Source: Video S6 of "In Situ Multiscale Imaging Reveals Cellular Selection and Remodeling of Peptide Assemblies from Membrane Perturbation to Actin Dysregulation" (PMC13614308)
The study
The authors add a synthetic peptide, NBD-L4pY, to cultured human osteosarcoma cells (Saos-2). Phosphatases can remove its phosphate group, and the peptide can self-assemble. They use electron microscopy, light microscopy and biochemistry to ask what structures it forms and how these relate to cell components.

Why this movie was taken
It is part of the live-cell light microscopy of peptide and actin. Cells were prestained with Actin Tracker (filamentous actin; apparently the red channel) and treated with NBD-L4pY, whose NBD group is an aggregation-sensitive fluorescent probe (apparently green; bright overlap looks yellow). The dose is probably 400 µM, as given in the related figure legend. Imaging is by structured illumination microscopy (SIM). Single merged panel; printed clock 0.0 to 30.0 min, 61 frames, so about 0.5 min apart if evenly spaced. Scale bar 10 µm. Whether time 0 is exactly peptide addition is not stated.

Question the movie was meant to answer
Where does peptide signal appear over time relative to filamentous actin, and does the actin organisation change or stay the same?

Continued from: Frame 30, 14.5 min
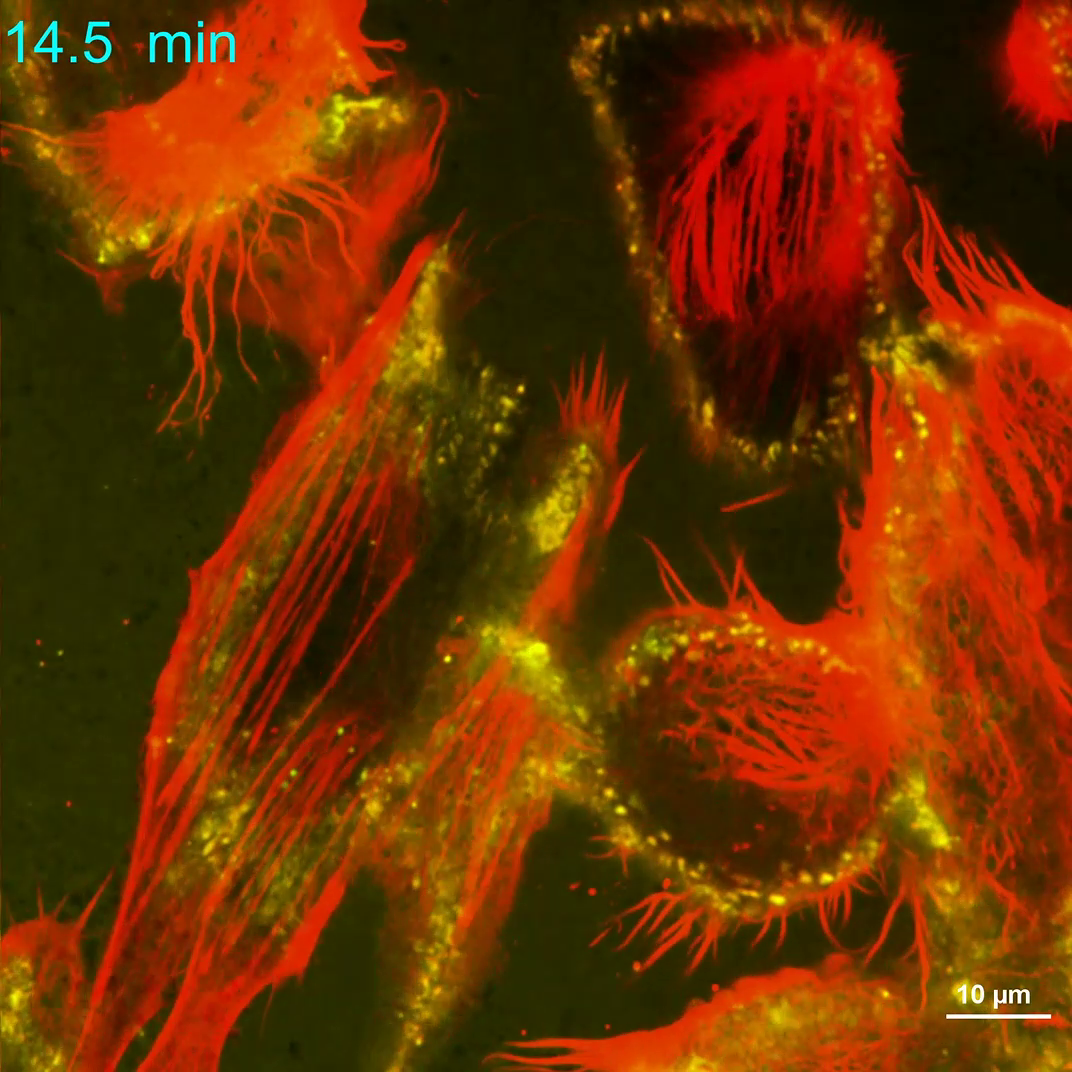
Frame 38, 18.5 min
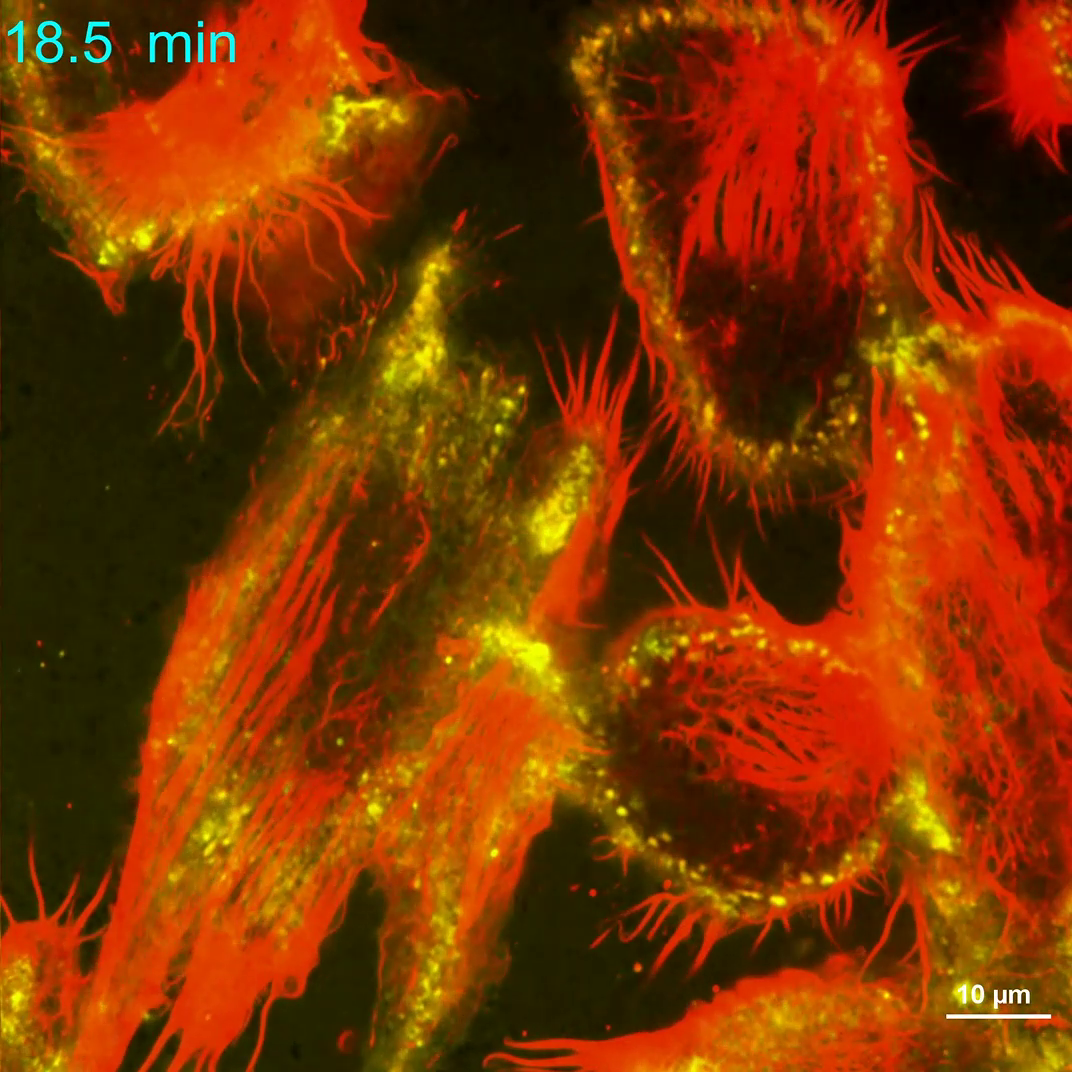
The elongated cell loses its last long anchor, while actin reappears at the edge the upper cell lost. The elongated cell's outer bundle slips from the NBD-L4pY-marked tip just after 14.5 min, retreating roughly 10–12 µm by 15.0 min and about 17 µm by 16.0 min, before stopping. This repeats the fast-then-slow recoil expected of prestressed cables. The tip deposits stay put, with small actin remnants nearby. Diffuse NBD in the cell's emptied middle now exceeds the medium, so peptide has probably entered and bound there, or lies on its surface.

The upper cell's contracted network stays gathered, but by 16.0–16.5 min a thin actin band appears along its former side, just outside the puncta, and by 18.5 min it bears many spikes. In blebs, a cortex is known to reform under detached membrane (PMC4632591), and similar polymerisation may occur here. However, actin signal brightens in most cells together, so dye entry, refocusing or display could also reveal existing filaments; this is weak evidence that the cell remains active. Spikes at the elongated cell's other tip also lengthen. Stable puncta beside both collapsing and reappearing actin suggest that neither process moves them.

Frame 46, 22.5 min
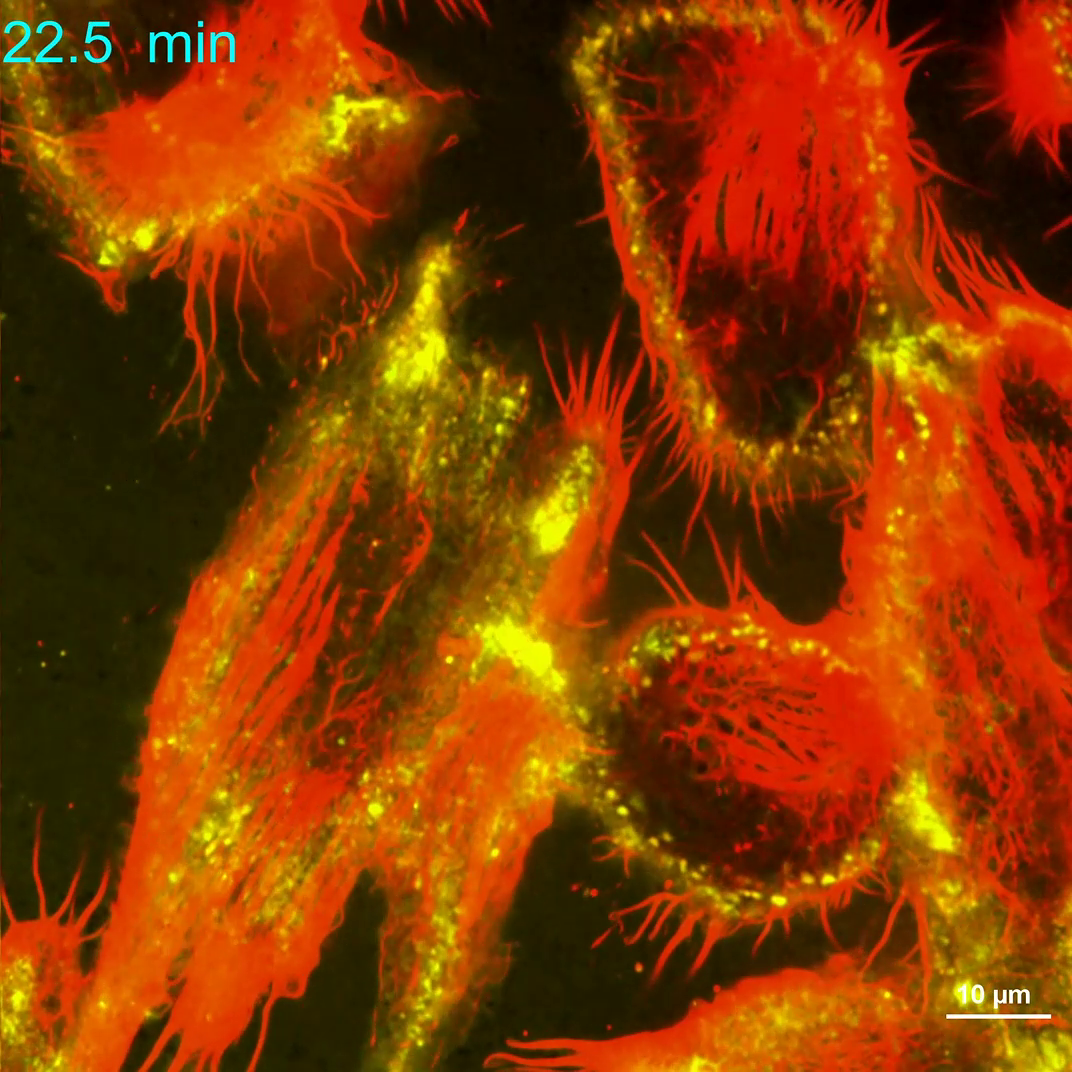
The cells have entered a quieter phase: collapse of the actin networks has nearly stopped, while NBD-L4pY deposits continue to gain signal. The contracted networks of the rounded and upper cells hardly move over 4 min, and the elongated cell's remaining bundles hold their length while blurring slightly. Most tension was probably released when the anchors failed, leaving networks held by surviving attachments, though falling myosin activity, energy loss or cell death could also stop them.

NBD brightens by about a third at the elongated cell's vacated tip and in the deposit beside its spike-bearing tip, while the open medium stays steady. Continued local assembly or uptake is therefore plausible, rather than display scaling alone. These deposits keep their positions and form no long filaments along F-actin.

A few fine actin strands become clearer beside the puncta in the upper cell's emptied lower end, perhaps modest reassembly, dye entry or refocusing. Most edge spikes scarcely change, so spike growth has largely ceased.

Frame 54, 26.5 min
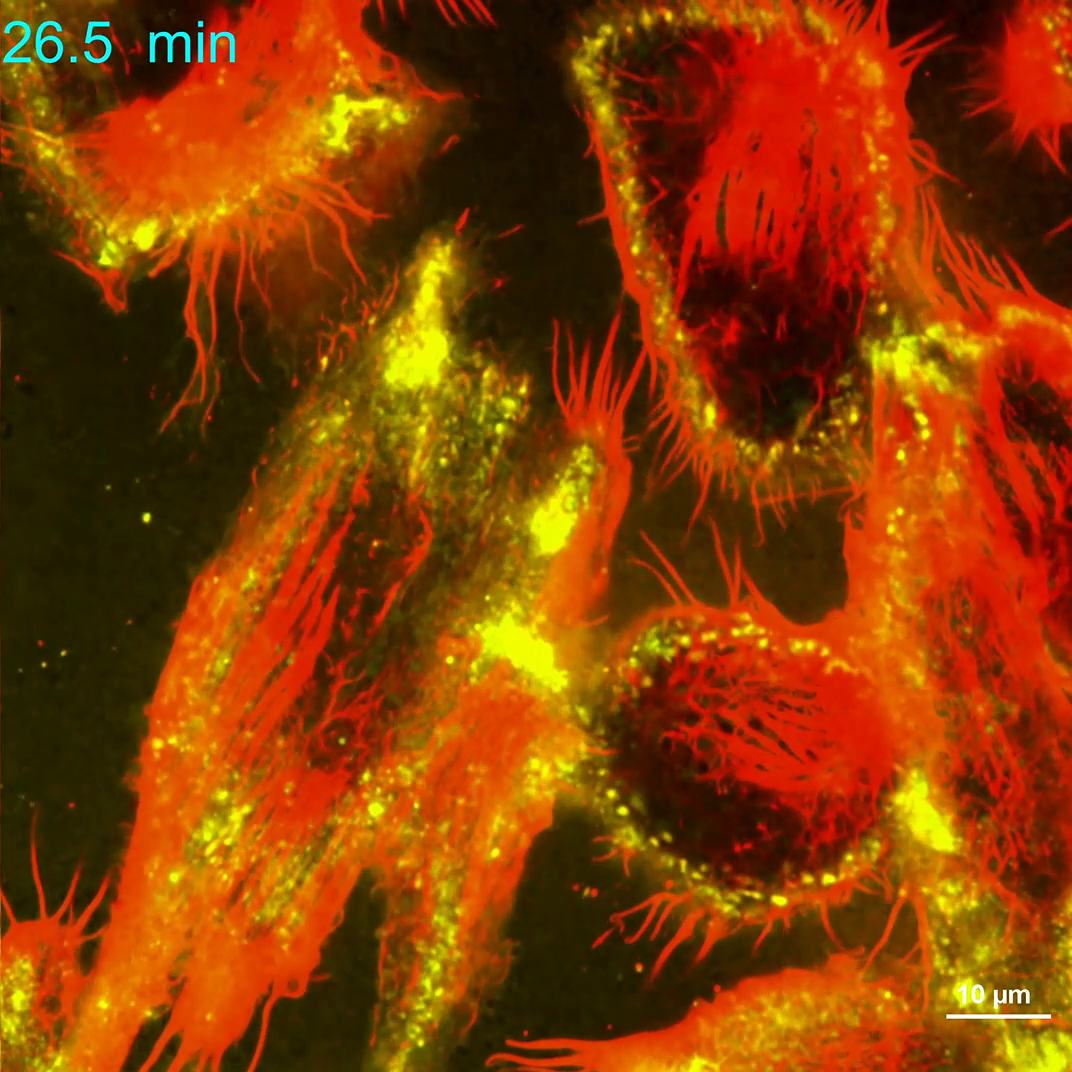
The cells remain mechanically quiet: the actin networks of the rounded and upper cells hold their contracted shapes, and the elongated cell's remaining bundles barely shorten. Some edge actin still moves. The spike-bearing tip of the elongated cell beside the upper cell straightens, and its fanned spikes swing into a tighter, more parallel bundle, mostly by 24.5 min. Residual tension or slow tip remodelling could do this, though passive bending is possible. The thin actin strand that already lay across the upper cell's lower spikes stays in place, more like a detached or stuck fibre than new assembly.

NBD-L4pY deposits at the vacated tip and contact patches fill in slightly, but the medium between the cells brightens too, so this is weaker evidence of continued assembly than before. Within the deposit behind the spikes, small NBD-edged rings seen earlier persist in the same places. They may be vesicles or membrane-bound peptide, but this plane cannot say. That deposit does not extend into the spikes, so peptide and F-actin remain largely separate even where they are neighbours.

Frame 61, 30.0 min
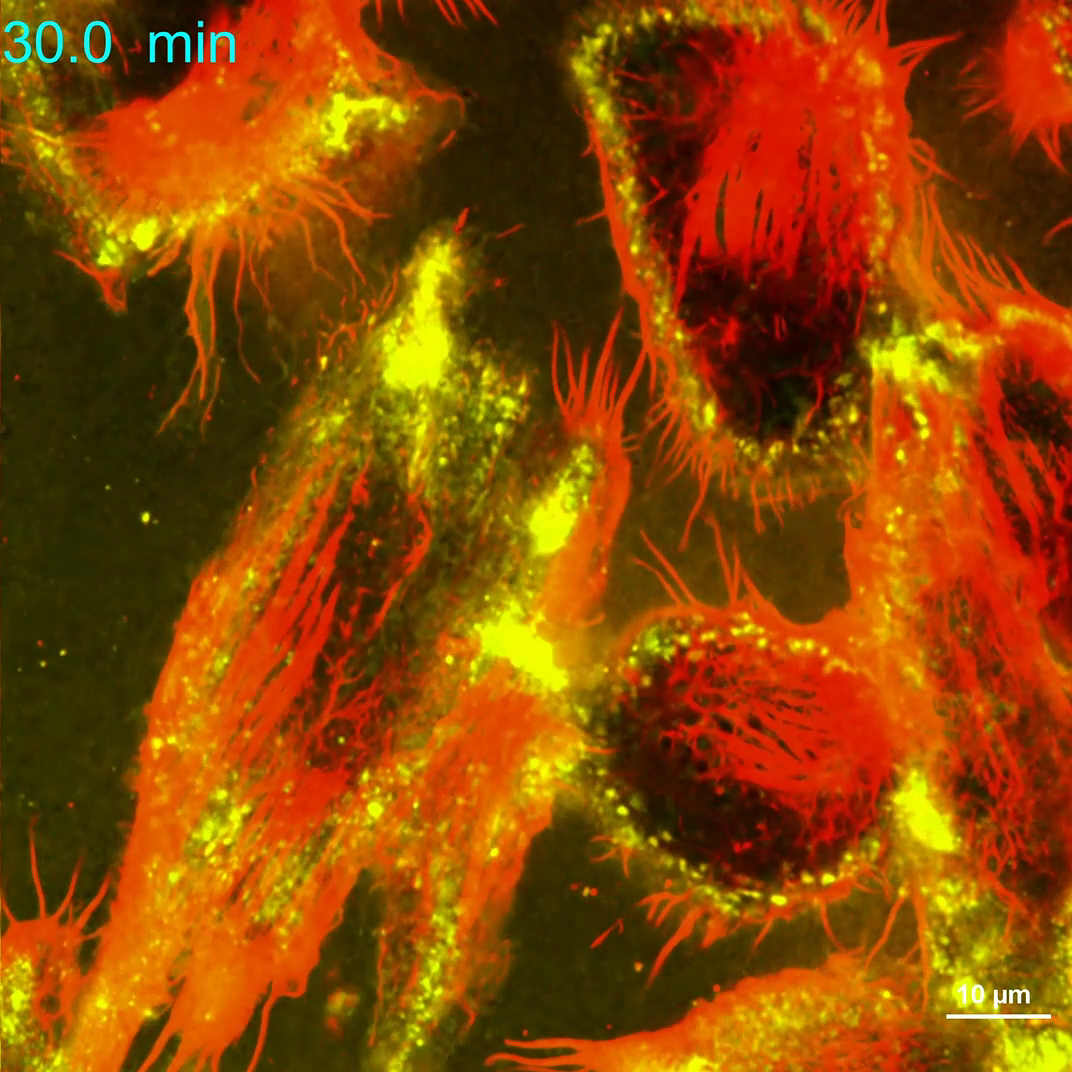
The cells end the recording mechanically quiet: the contracted actin networks of the rounded, upper and elongated cells keep their shapes, and only edge spikes move. One of the rounded cell's kinked lower spikes parts at about 29.0 min; its base shortens, leaving a separate F-actin fragment, perhaps a tip still stuck to the substrate. The strand across the upper cell's lower spikes fades into the brightening background.

NBD signal in the medium rises further while deposits keep their pattern, so late brightening cannot be credited to assembly alone; released peptide, suspended aggregates or display changes are possible. The emptied interiors of the rounded and upper cells look darker than the medium, but those of the elongated and upper-left cells are brighter. Since the rounded cell's interior had nearly matched the medium earlier, its present darkness does not show that its membrane stayed intact.

Across the movie, NBD-L4pY accumulated before most actin detached, stayed put afterwards, and never visibly traced stress fibres; diffuse NBD also entered several cell interiors. Actin therefore reorganised strongly without acting as an obvious template, but causation needs an untreated control.

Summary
Saos-2 cells begin spread and under tension, with stress fibres and thick marginal actin bands (0.0 min). Surface alkaline phosphatase, known to be abundant in these cells, probably dephosphorylates NBD-L4pY so that it assembles at or near the membrane. NBD-bright puncta appear from 0.5 min and, by 4.0 min, outline cell margins and fill patches at cell contacts. Actin networks then detach cell by cell: the rounded cell from about 4.5 min, the upper cell from 11.0 min, and the elongated cell in abrupt steps between 12.5 and 16 min. Their fast, then slowing retreat suggests prestressed cables recoiling as anchors fail, followed by partial disassembly. The deposits keep the old outlines. Diffuse NBD also enters cell interiors at different times: the rounded and upper-left cells from about 5.5–6 min, the elongated cell from about 13 min, while the upper cell stays darker than the medium well after its actin leaves. Edge spikes lengthen or appear by 12.0–18.5 min. From about 17 min the networks barely move, while deposits brighten in place; late brightening of the medium makes continued assembly uncertain.

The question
The movie answers partly. It shows clearly that concentrated NBD-L4pY signal lies mainly at margins and contacts and in patches between or beside stress fibres, without visibly tracing them (9.0 min), that it stays put when actin leaves (12.0, 22.5 and 30.0 min), and that a diffuse part reaches several interiors (8.0 and 14.5 min). F-actin is therefore not an obvious template, although some overlap exists and one plane cannot exclude finer association. It also shows clearly that actin organisation changes: compare 0.0 with 12.0 and 22.5 min. Whether peptide causes this is unanswered. Deposits precede most detachment, and a related phosphopeptide breached Saos-2 membranes and collapsed their actin within minutes (PMC13067268), but here there is no untreated or non-cleavable peptide control, and light, handling or dye stress remain possible.

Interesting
Cortex and membrane seem to separate. Actin withdraws while puncta preserve the outline, perhaps because membrane-cortex links or adhesions fail. NBD entry follows the start of detachment in the rounded cell, yet the upper cell detaches while still largely dark, so a large leak is probably not the trigger; a smaller calcium leak could be. I am moderately confident. A membrane dye with calcium, ezrin and paxillin reporters, imaged in z-stacks, would distinguish these; blebbistatin should slow retreat if myosin drives it.

Spikes appear beside collapsed networks, notably outside the upper cell's former side band by 18.5 min, and fibres emerge in the weakly stained cell by 12.0 min. They could be new filaments, or existing ones revealed by refocusing or by dye entering leaky cells. Confidence is low. Formin inhibition, z-stacks and a viability dye would help.

Deposits persist at contacts and at the elongated cell's vacated tip, where streaks align; small NBD-edged rings persist in the deposit at its other tip. They may mark phosphatase-rich membrane, former adhesions or vesicles. Their persistence is well supported; their identity is a guess. Correlative electron microscopy, phosphatase and adhesion labels, phosphatase inhibition and photobleaching recovery could test this.

